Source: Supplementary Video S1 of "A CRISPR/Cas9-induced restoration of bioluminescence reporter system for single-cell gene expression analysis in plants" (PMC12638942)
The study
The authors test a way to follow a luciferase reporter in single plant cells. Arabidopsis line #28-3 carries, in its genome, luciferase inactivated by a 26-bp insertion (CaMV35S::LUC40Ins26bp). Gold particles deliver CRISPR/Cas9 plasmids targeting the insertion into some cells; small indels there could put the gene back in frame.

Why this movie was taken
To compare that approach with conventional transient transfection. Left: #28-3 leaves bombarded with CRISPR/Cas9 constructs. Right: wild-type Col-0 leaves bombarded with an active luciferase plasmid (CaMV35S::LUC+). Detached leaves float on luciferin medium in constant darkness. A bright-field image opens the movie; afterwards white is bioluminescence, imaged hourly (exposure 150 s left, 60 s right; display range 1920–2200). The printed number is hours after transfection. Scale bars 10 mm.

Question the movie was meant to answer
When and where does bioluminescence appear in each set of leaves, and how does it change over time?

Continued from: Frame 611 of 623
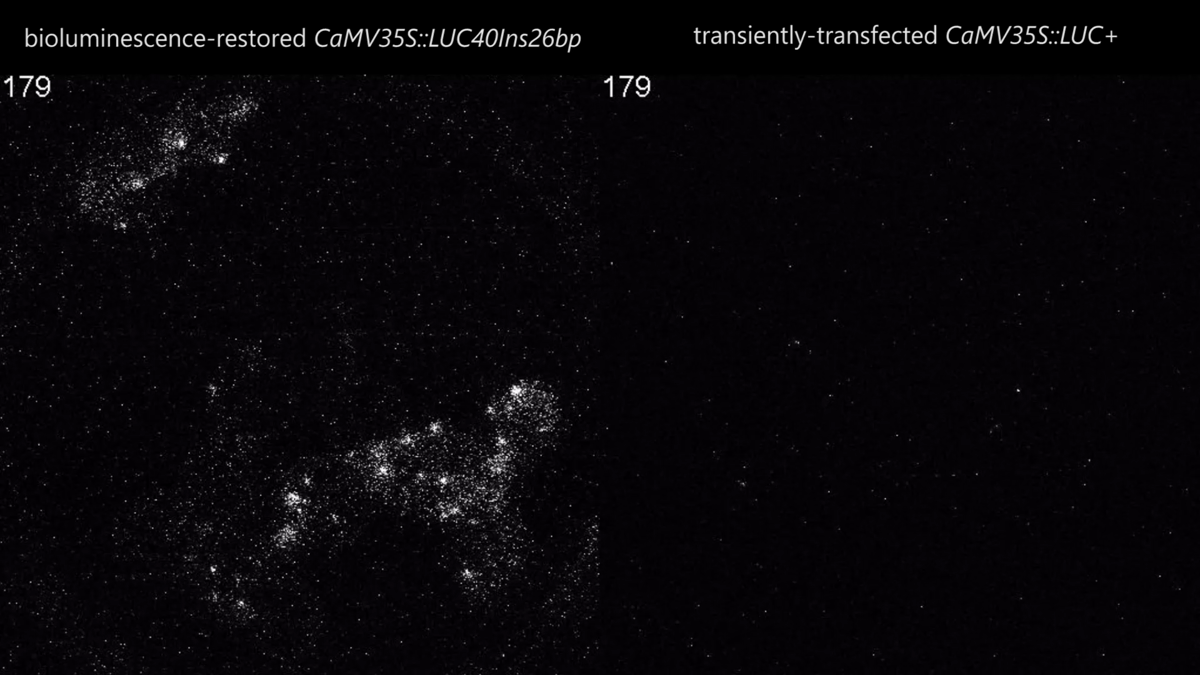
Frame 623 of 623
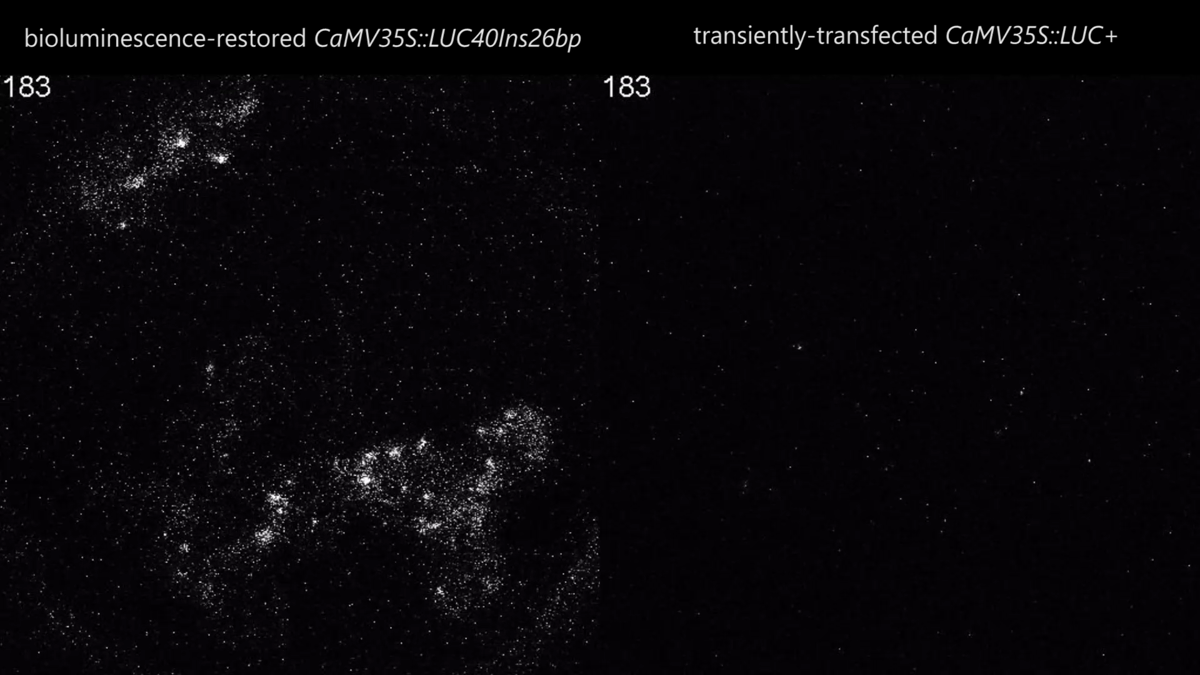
At 183 h, edited #28-3 cells are still making luciferase, so some restored reporters have kept working for more than a week in darkness. In the central leaf the main points keep their arrangement through a slight clockwise drift and mostly flicker around the same level, so the shared decline I saw before has not clearly continued. The small upper leaf's marginal cell, among the strongest at 179 h, loses activity stepwise and is modest by 182 h, while its blade glow persists. That fits a fall in this cell's transcription or health better than loss of luciferin. The outermost leaf holds, and one of its marginal cells brightens slightly.

In the wild-type leaves, four or so weak specks recur and shift together by the same small amount, as real sources on floating tissue would. "Specks near noise" was therefore too dismissive: a few cells probably still express a little plasmid luciferase. Overall, plasmid expression came early and ran down, whereas edited cells started later and kept reporting, though not at constant output.

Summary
Luciferase reports each cell's recent enzyme synthesis, as well as its supply of luciferin, ATP and oxygen. Wild-type cells can transcribe the delivered LUC+ plasmid directly. Four sources glowed by about 1 h, about twenty by 2 h, at least thirty by 3 h and more than forty by 5 h. Their combined light peaked near 7 h, was already falling by 10 h, was weak by 82 h and was down to a few specks at 183 h, probably as plasmids were lost or silenced. In #28-3, a cell must first make Cas9, cut the insertion and repair it in frame. The first candidate point appeared at 8 h, and about seven were present by 10 h. One central leaf reached about ten points by 21–25 h, and those points then brightened to about 34 h. Further points appeared as late as about 144 h. Individual cells rose, dimmed or flickered, and the central leaf's points lost about half their light after 153 h, but the #28-3 leaves still held many glowing points at 183 h, consistent with a permanent genomic template.

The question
The movie answers clearly when and where light appears. Plasmid cells came on at 1–5 h as scattered bright points across most wild-type leaves (frames 77–89), peaked near 7 h (frame 95) and declined (frames 103–319) almost to nothing (frame 623). #28-3 points began at 8–10 h (frames 97–103), were dimmer and fewer, concentrated in some leaves, increased mainly until about 25 h (before frame 175) and persisted to 183 h (frame 623).

It answers only partly how brightness compares and why. Exposures differ, the brightest plasmid sources saturate, and no sequencing is shown here. The study's control movie supports editing for most points: #28-3 leaves given nonsense constructs, guide alone or Cas9 alone show none to about four points at 17–56 h, where the edited dish shows twenty or more. But the nonsense dish has one lasting point by about 5 h, so no single point is proof.

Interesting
1. Neighbouring #28-3 points diverged in output. In the central leaf some dimmed while others strengthened, notably at 34–56 h and 114–132 h. Transcription, silencing or cell health could differ. I am confident of the divergence, not its cause. A second constitutive luciferase of another colour would separate cell health from reporter expression, and wounding could be scored with a viability dye.

2. New points emerged days after bombardment (about 73–77 h and 144 h). This could mean late repair or reactivation of earlier edits, but a few late points also occur in the nonsense control, so the latest ones may not be edits at all. Inducible Cas9 switched off at set times, with sequencing of dissected spots, would discriminate.

3. #28-3 blades glowed diffusely throughout. The glow faded over the first 5 h, held low, then strengthened after about 100 h. All three #28-3 control dishes show the early fade and persistent glow, with some blades brightening late, while wild-type blades hardly glow even allowing for exposure. Leaky luciferase from the out-of-frame gene, for example by ribosomal frameshifting or internal initiation, is the likeliest source; the late rise is unexplained. Unbombarded #28-3 and Col-0 leaves, with and without luciferin at equal exposure, would test it.

